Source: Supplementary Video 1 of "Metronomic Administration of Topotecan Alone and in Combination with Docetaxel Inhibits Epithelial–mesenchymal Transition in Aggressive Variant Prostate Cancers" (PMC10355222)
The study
The authors compare human prostate cancer cell lines, and test topotecan schedules alone or with docetaxel, using sequencing, flow cytometry, toxicity assays and a microfluidic migration assay.

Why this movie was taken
It belongs to the migration assay, which compares PC-3 cells with the related PC-3M line in PDMS microchannels. The caption does not name the line or channel size. The cells are probably untreated PC-3 or PC-3M. Judged against the scale bar, the channels look like the wider type (10 × 10 µm, "partially confining") rather than the narrow type (3 µm wide, 10 µm high), but this is not certain. Single panel, label-free phase contrast, 10x objective. Parallel vertical channels cross the middle; the cells start in the area below them. Medium with 10% serum is put in the chemoattractant inlet line, presumably feeding the area above. One image every 10 min; printed clock 00:00 to 08:00 (hr:min), 49 frames. Scale bar 50 µm.

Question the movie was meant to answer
Do the cells enter the microchannels during the recording, and if so how many, when, and how do they move and change shape?

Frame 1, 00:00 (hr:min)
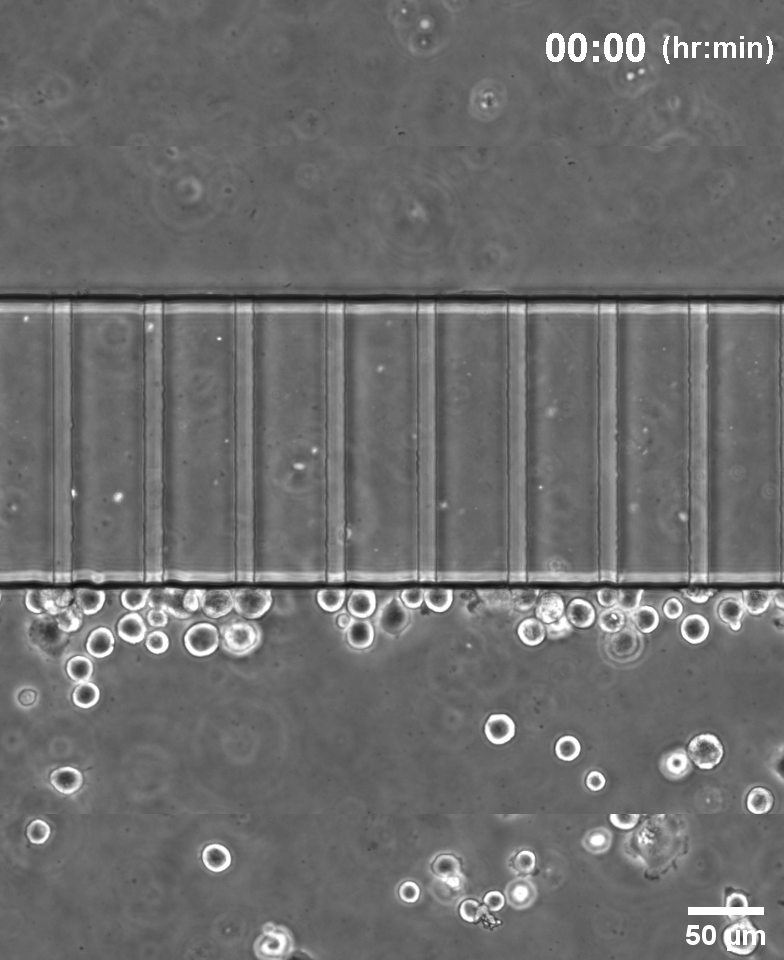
Human prostate cancer cells, probably untreated PC-3 or PC-3M, have just been seeded beside a row of narrow PDMS channels, and the assay asks whether they will squeeze through toward serum. PC-3 derives from a bone metastasis, and the channels stand in for the tight tracks a disseminating cell meets in tissue. In other work, such cells first adhere through integrins, spread by actin polymerization, and polarize; serum growth factors can bias that polarity. Inside a channel, actin protrusion, wall contacts, myosin contraction and water flux can all contribute to movement, while the stiff nucleus resists squeezing.

At time zero the cells have barely begun this sequence. Most are round and phase-bright, as expected of thick, weakly attached cells soon after suspension. Many are packed against the wall at the channel entrances, probably carried there by seeding flow rather than by migration. A few farther back look flatter, with ragged edges, so attachment may have started or these cells may be damaged. The eight full channels in view hold no recognizable cells. Rounded cells are commonly 15–20 µm across, against channels of roughly 10–12 µm, so entry will require them to elongate. The serum gradient itself is invisible here, so directed movement alone would not prove chemotaxis.

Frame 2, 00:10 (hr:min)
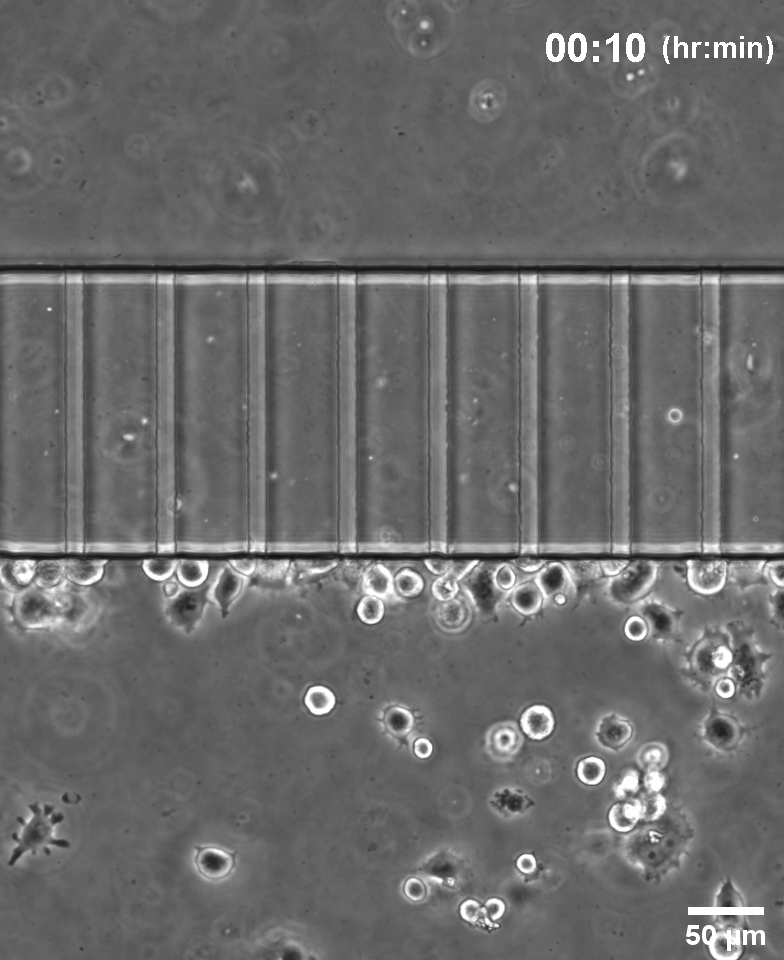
Prostate cancer cells are going from resting on the floor to gripping it. Several that were smooth and round have put out short spikes or broader arms within ten minutes. A cell near the far lower edge now holds on with several stubby dark arms. Along the entrance wall, some round cells have become dark, flattened or spindle-shaped, losing their bright halo as they thin. The channel region has shifted by about two channel spacings between frames, so I matched cells by their neighbour pattern; those newly in view cannot be counted as changed.

This is probably integrin adhesion coupled to actin-driven filopodia and small lamellipodia, with membrane coming from surface folds. The spikes often point in several directions, suggesting attachment before stable polarization. Others remain round, so timing varies between cells. The ragged edges noted earlier now fit spreading better than damage, at least for most cells. No cell has visibly entered a channel.

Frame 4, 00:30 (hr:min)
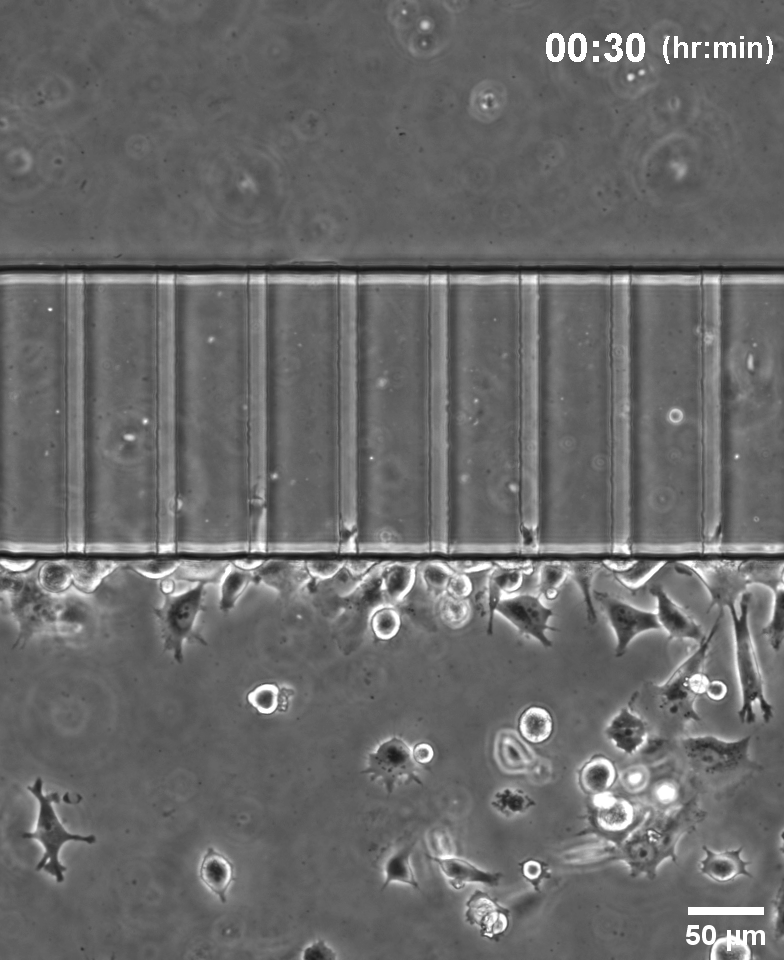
The first prostate cancer cells are now probing the channels while their neighbours keep spreading. A dark process appears in the mouth of the fourth channel from the left by 00:20. By 00:30 the third, sixth and eighth hold similar dark, irregular fronts. The third reaches deepest, roughly 40 µm in, the others about 20 µm. These are probably actin-driven leading edges of cells pressed against the entrances. I cannot see whether any nucleus has followed, so this is the start of entry, not completed entry. Serum may favour it, but cells spreading at an opening would also extend along its walls.

On the open floor, the many-armed cell has traded stubby projections for a few long arms, and cells near the wall have become angular or spindle-shaped, one about 80 µm long. Another cell spread broadly by 00:20, then drew inward leaving spikes, which suggests myosin contraction is already competing with protrusion. Several cells remain round, so timing still varies.

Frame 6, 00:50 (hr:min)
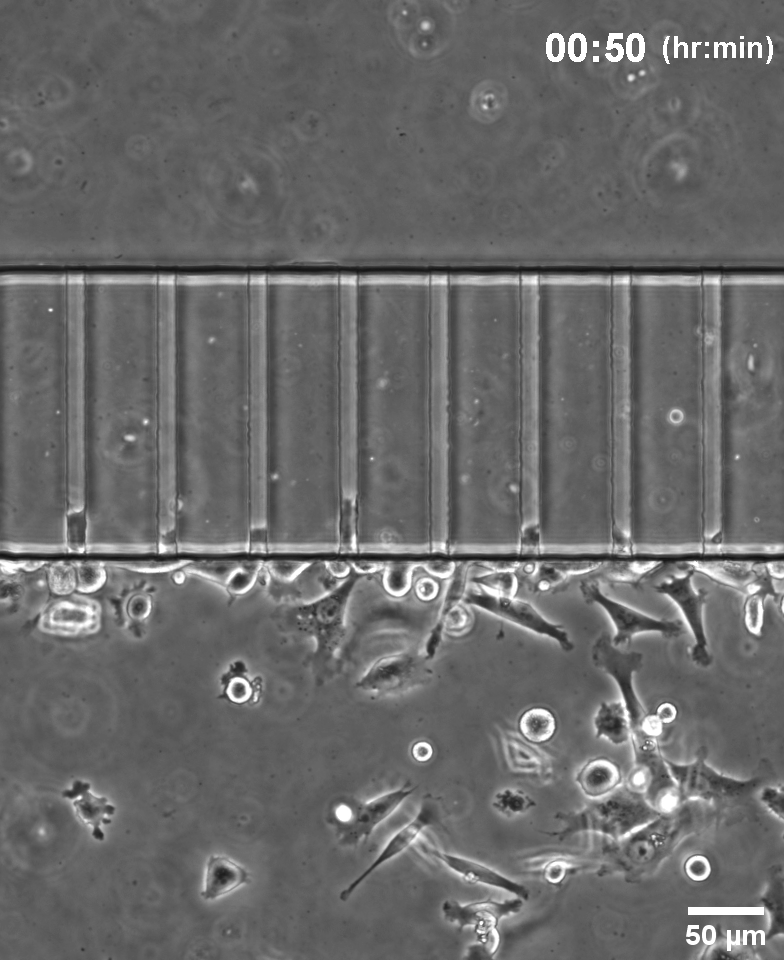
The prostate cancer cells are now testing most of the channels, but their advances are reversible. The first channel, empty at 00:30, gains a dark front by 00:40 that reaches about 30 µm in by 00:50. The fourth front doubles its depth to just over 40 µm. Smaller fronts appear in the second and seventh mouths, while the third, previously deepest, has dropped back to under 20 µm and the sixth advances slightly, then recedes. Only the fifth lacks a clear front. Opposite outcomes in neighbouring channels suggest that each cell's balance of actin protrusion, wall adhesion and myosin pulling decides its progress, even if serum biases it. No nucleus is clearly inside yet.

On the open floor, one cell in the cluster extends a broad fan, probably a lamellipodium, on a long stalk toward the channels, a sign of stronger polarity. The many-armed cell narrows, then contracts into a ragged compact body, and a spiky cell beside the cluster rounds up, so early spreading is not yet stable.

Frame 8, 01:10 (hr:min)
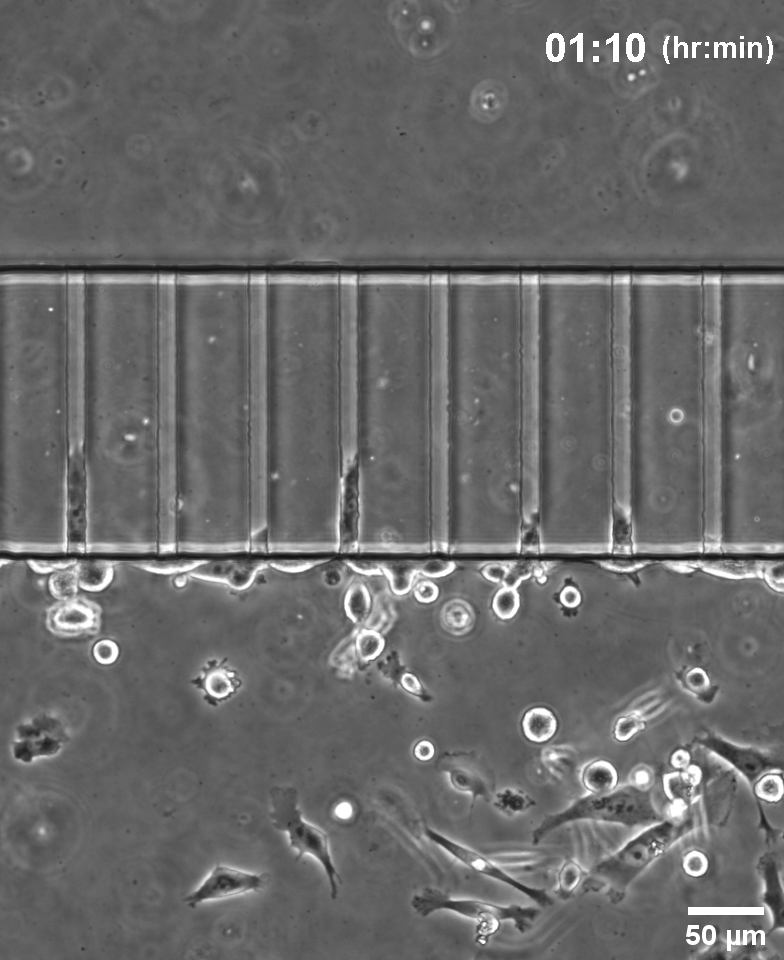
The prostate cancer cells in two channels have gone from probing to sustained advance. In the first, granular cytoplasm fills the width, and its front moves from about 30 to 70 µm deep, roughly 2 µm/min. The fourth front advances from about 40 to 65 µm, mostly in the first ten minutes, and by 01:10 a pale oval with a dark spot lies about 30 µm in: the first nucleus, with its nucleolus, seen inside a channel. The first column shows only dark spots so far. Both rears still reach the mouth, so complete entry is unproven. Contact with all four walls probably helps channel actin protrusion into one direction. The seventh front doubles to about 30 µm and the sixth gains a little, while the second and eighth fronts withdraw.

On the floor, many spread cells near the wall shorten or round up, and the fan-bearing cell loses its fan by 01:10, leaving a compact body there. Strong myosin contraction or failing adhesions could explain this. Deeper cells remain elongated, so the contraction is not universal. Ten-minute gaps make some identities uncertain.

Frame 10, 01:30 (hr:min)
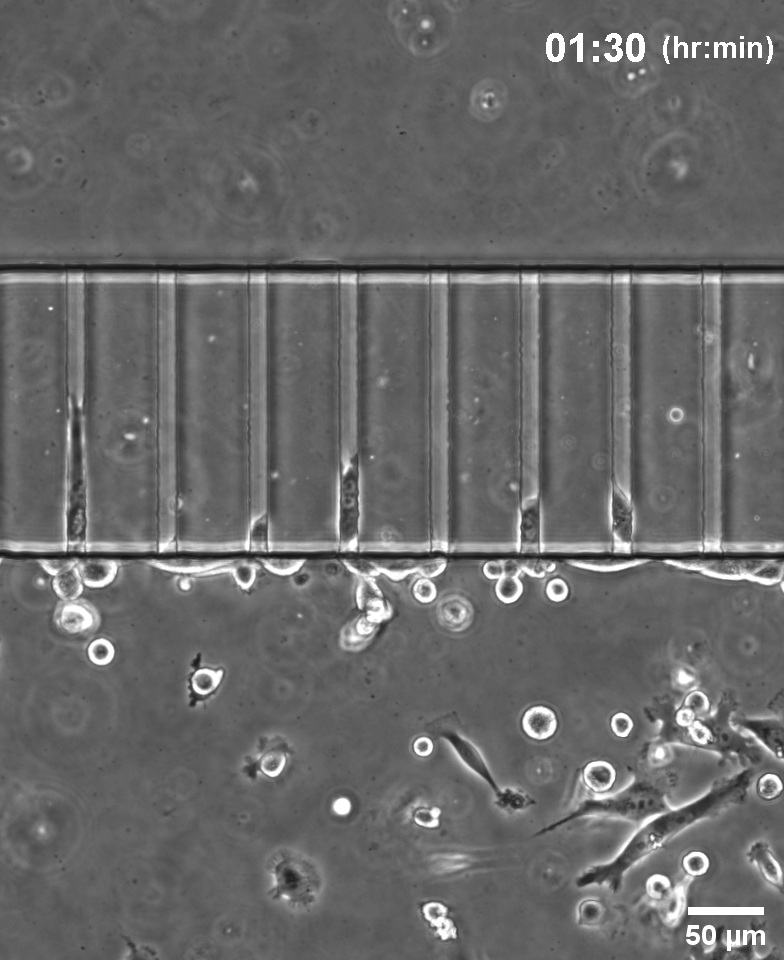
The prostate cancer cells are turning advance into whole-body movement. In the seventh channel, the front moves from about 30 to 45 µm deep and the rear peels off one wall, though its other corner still reaches the mouth. The fourth front stalls near 65 µm while its trailing end rounds and lifts from one wall, so the rear is catching up, as myosin contraction and adhesion release would do. Neither entry is complete yet. The fourth column now shows two pale ovals, each with a dark spot, about 30 and 45 µm deep: two nuclei, in one binucleate cell or two cells end to end.

The first cell reaches about 105 µm by tapering into a long, narrow process. Its nucleolus-like spots lie near 40 µm and its granules behind them, so protrusion is outrunning the nucleus and body. The third and sixth cells also advance about 10 µm.

On the floor, a compact cell becomes a spindle within ten minutes, with a channel-facing fan and thin tail. Two long cells farther back persist to 01:20 but are gone by 01:30; nearby compact forms suggest retraction, though detachment is possible.

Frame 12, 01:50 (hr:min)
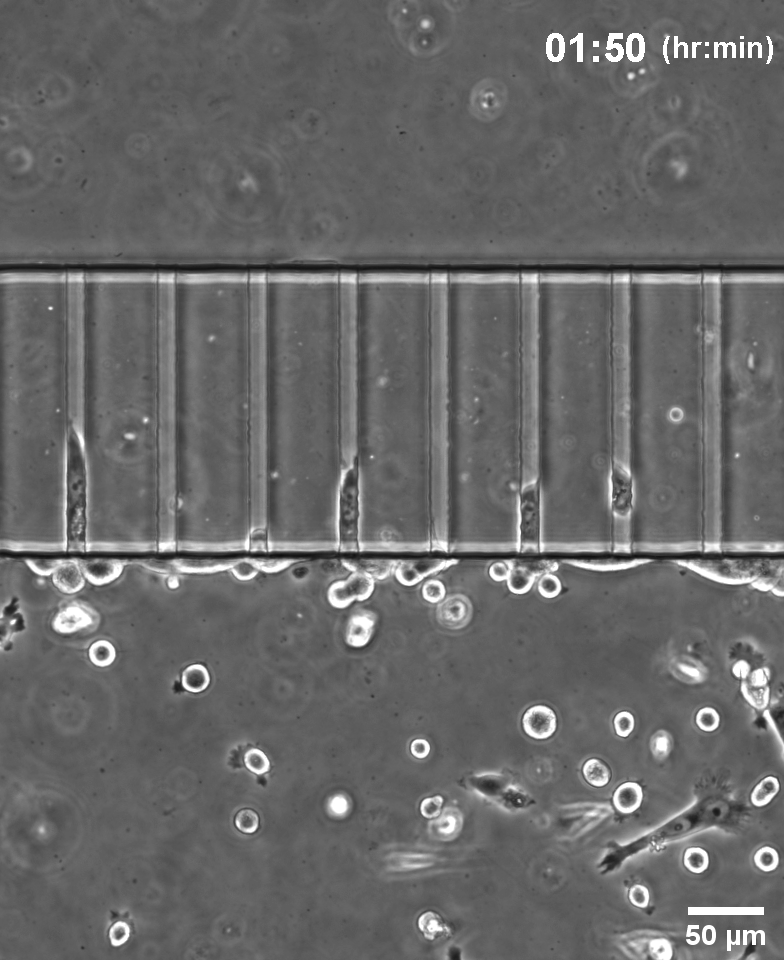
The seventh channel now shows whole-body entry clearly. The prostate cancer cell draws a tapered rear forward by 01:40, and by 01:50 it is a compact body about 30 µm long, its rear roughly 25 µm past the mouth while its front gained only about 10 µm. The rear thus outpaces the front, as expected if myosin contraction and adhesion release pull it up. The fourth cell also rounds its rear just inside the entrance at 01:40, probably wholly inside, with both nuclei in its forward half. By 01:50 paler cytoplasm reaches the mouth again, either the rear spreading back or another cell following it.

The first cell holds its thin process to 01:40, then retracts it to about 80 µm as the forward part thickens, perhaps as cytoplasm moves into it. The sixth advances to about 45 µm; the third withdraws.

On the floor, a spindle collapses and its fan disappears, while more round cells appear, some beside dark ragged fringes that probably mark lingering adhesions. One long cell persists with two nucleus-like ovals, suggesting a binucleate cell or two overlapping cells.

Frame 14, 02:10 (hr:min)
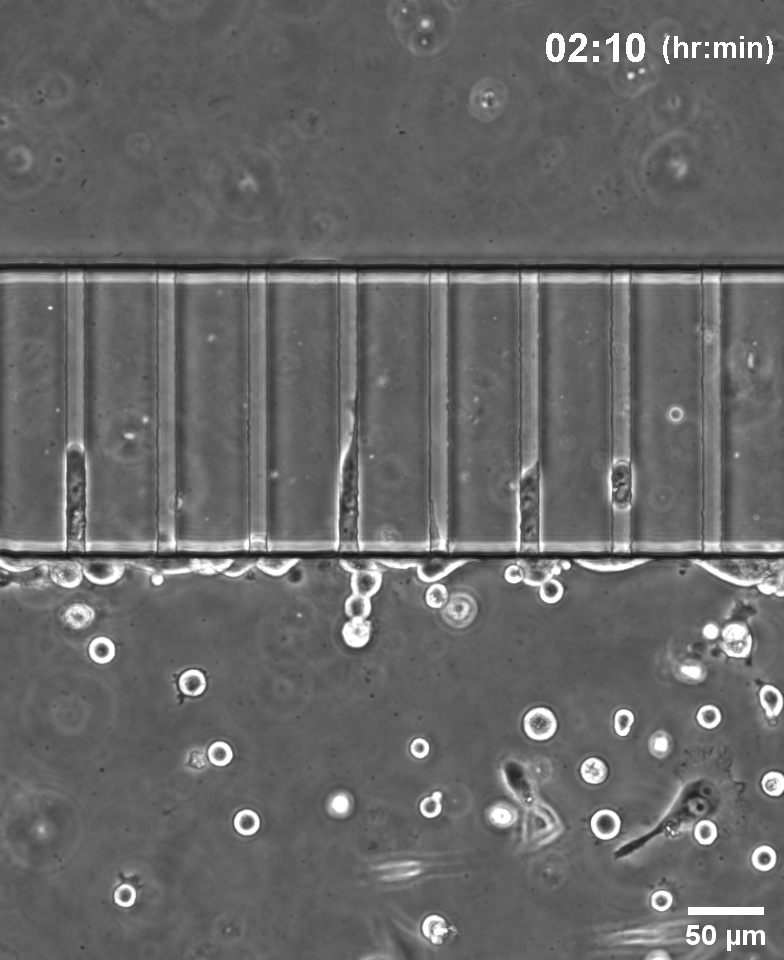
The prostate cancer cells in neighbouring channels are in different phases of crawling. The fourth sends a thin process along one wall from about 60 to 105 µm deep, roughly 2 µm/min, while its granular body lags, repeating the first cell's protrusion-led advance. The first cell's tapered tip is now a blunt front near 70 µm; actin-driven protrusion has probably stopped there while contraction and membrane tension pull the edge smooth. The seventh stays wholly inside but nearly stalls, with rounded, clear caps at both ends, suggesting weakened polarity. The sixth advances to about 55–60 µm, the third almost withdraws, and a thin wedge enters the fifth. Only the seventh's entry is clear.

On the floor, the two nuclei of the long cell, each with a nucleolus, now sit together behind a broad ruffled lamella opposite a thin tail. Shared cytoplasm favours a binucleate cell. Its lamella fans out obliquely toward the channel side, so it is polarized partly toward serum, which one cell cannot show to be guidance. Many others remain round.

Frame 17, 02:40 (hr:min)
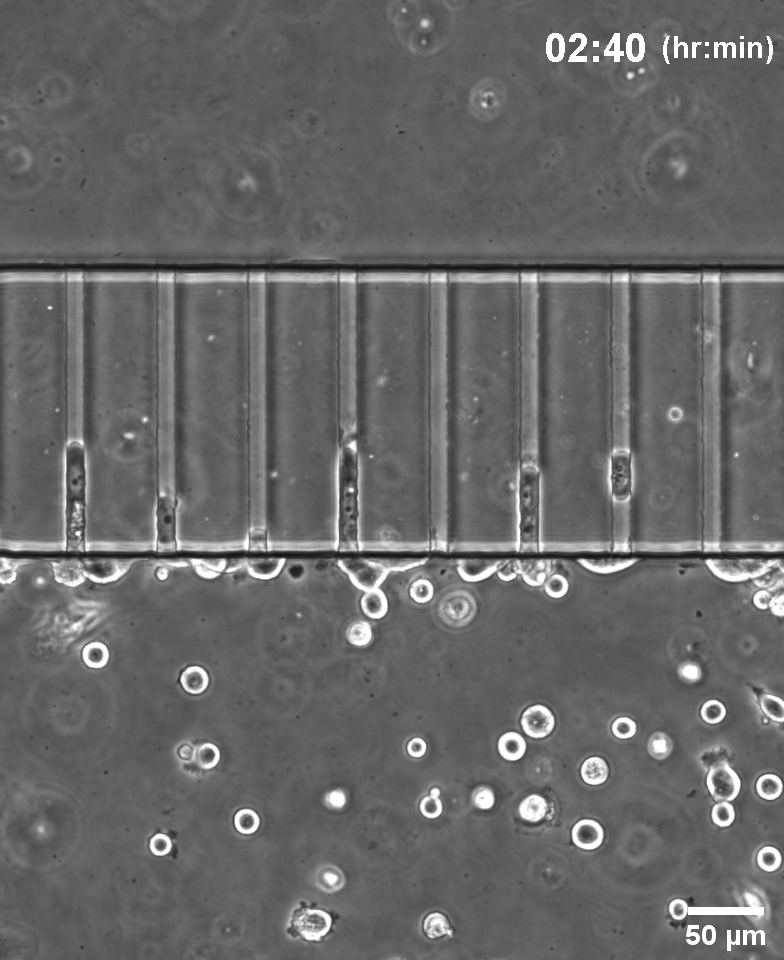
A new prostate cancer cell has pushed into the second channel, while the leaders mostly consolidate. Its front goes from the mouth to about 30 µm deep by 02:30 and 40 µm by 02:40, with dense cytoplasm filling the width close behind. Its rear is still near the entrance edge. The fourth cell pulls its thin process back by 02:20, becomes blunt at about 65 µm, then extends a small ragged tip by 02:40, so it is again exploring rather than advancing steadily. The first and sixth hold nearly still, the fifth's thin wedge withdraws, and the seventh, still the only clear whole-body entry, creeps about 5 µm. Nuclei are inside: pale ovals with dark nucleoli show in the first and fourth channels, and two lie end to end in the sixth, so that column holds a binucleate cell or two cells.

On the floor, the binucleate cell stays spread to 02:20, then loses its tail and compacts within ten minutes, leaving a shrinking fringe, probably retraction fibres. A neighbouring spindle also rounds up. Contraction outrunning adhesion fits both, whereas elongated shape persists in the channels, perhaps because the walls impose it.

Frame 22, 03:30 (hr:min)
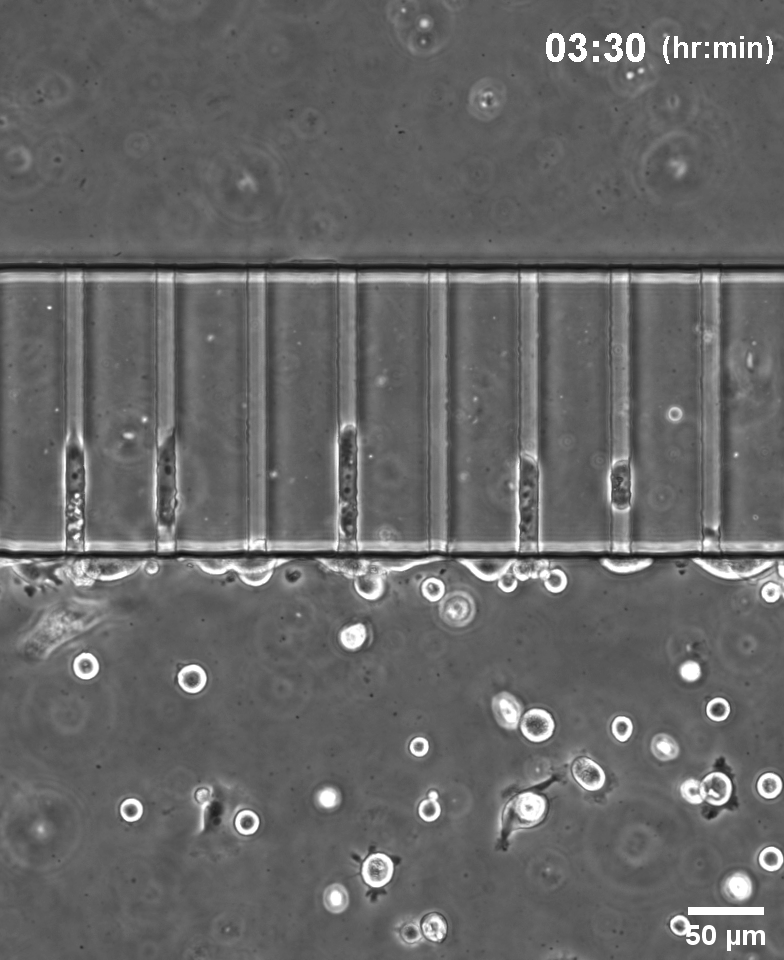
A second prostate cancer cell has now clearly entered whole. The cell in the second channel advances in every frame, its front going from about 40 to 80 µm deep (0.8 µm/min). Its tapered rear clears the mouth by 03:30, about 15 µm in. Here protrusion and rear retraction stay coupled, probably through sustained front–rear polarity.

The fourth cell again sends out a thin process, forked at its tip and about 115 µm deep by 03:00, but pulls it back to about 80 µm within ten minutes. Its adhesions probably could not hold against myosin tension, so reaching far has gained it little. The first grows a short tapered tip and the sixth gains a few micrometres. The seventh slips back about 5 µm, so entry does not guarantee onward migration. The third withdraws, while a small front enters the eighth.

On the floor, one cell spreads widely by 03:10, then shrinks; another becomes bipolar. A round cell with stubby projections travels about 50 µm, so rounded cells are not necessarily inactive.

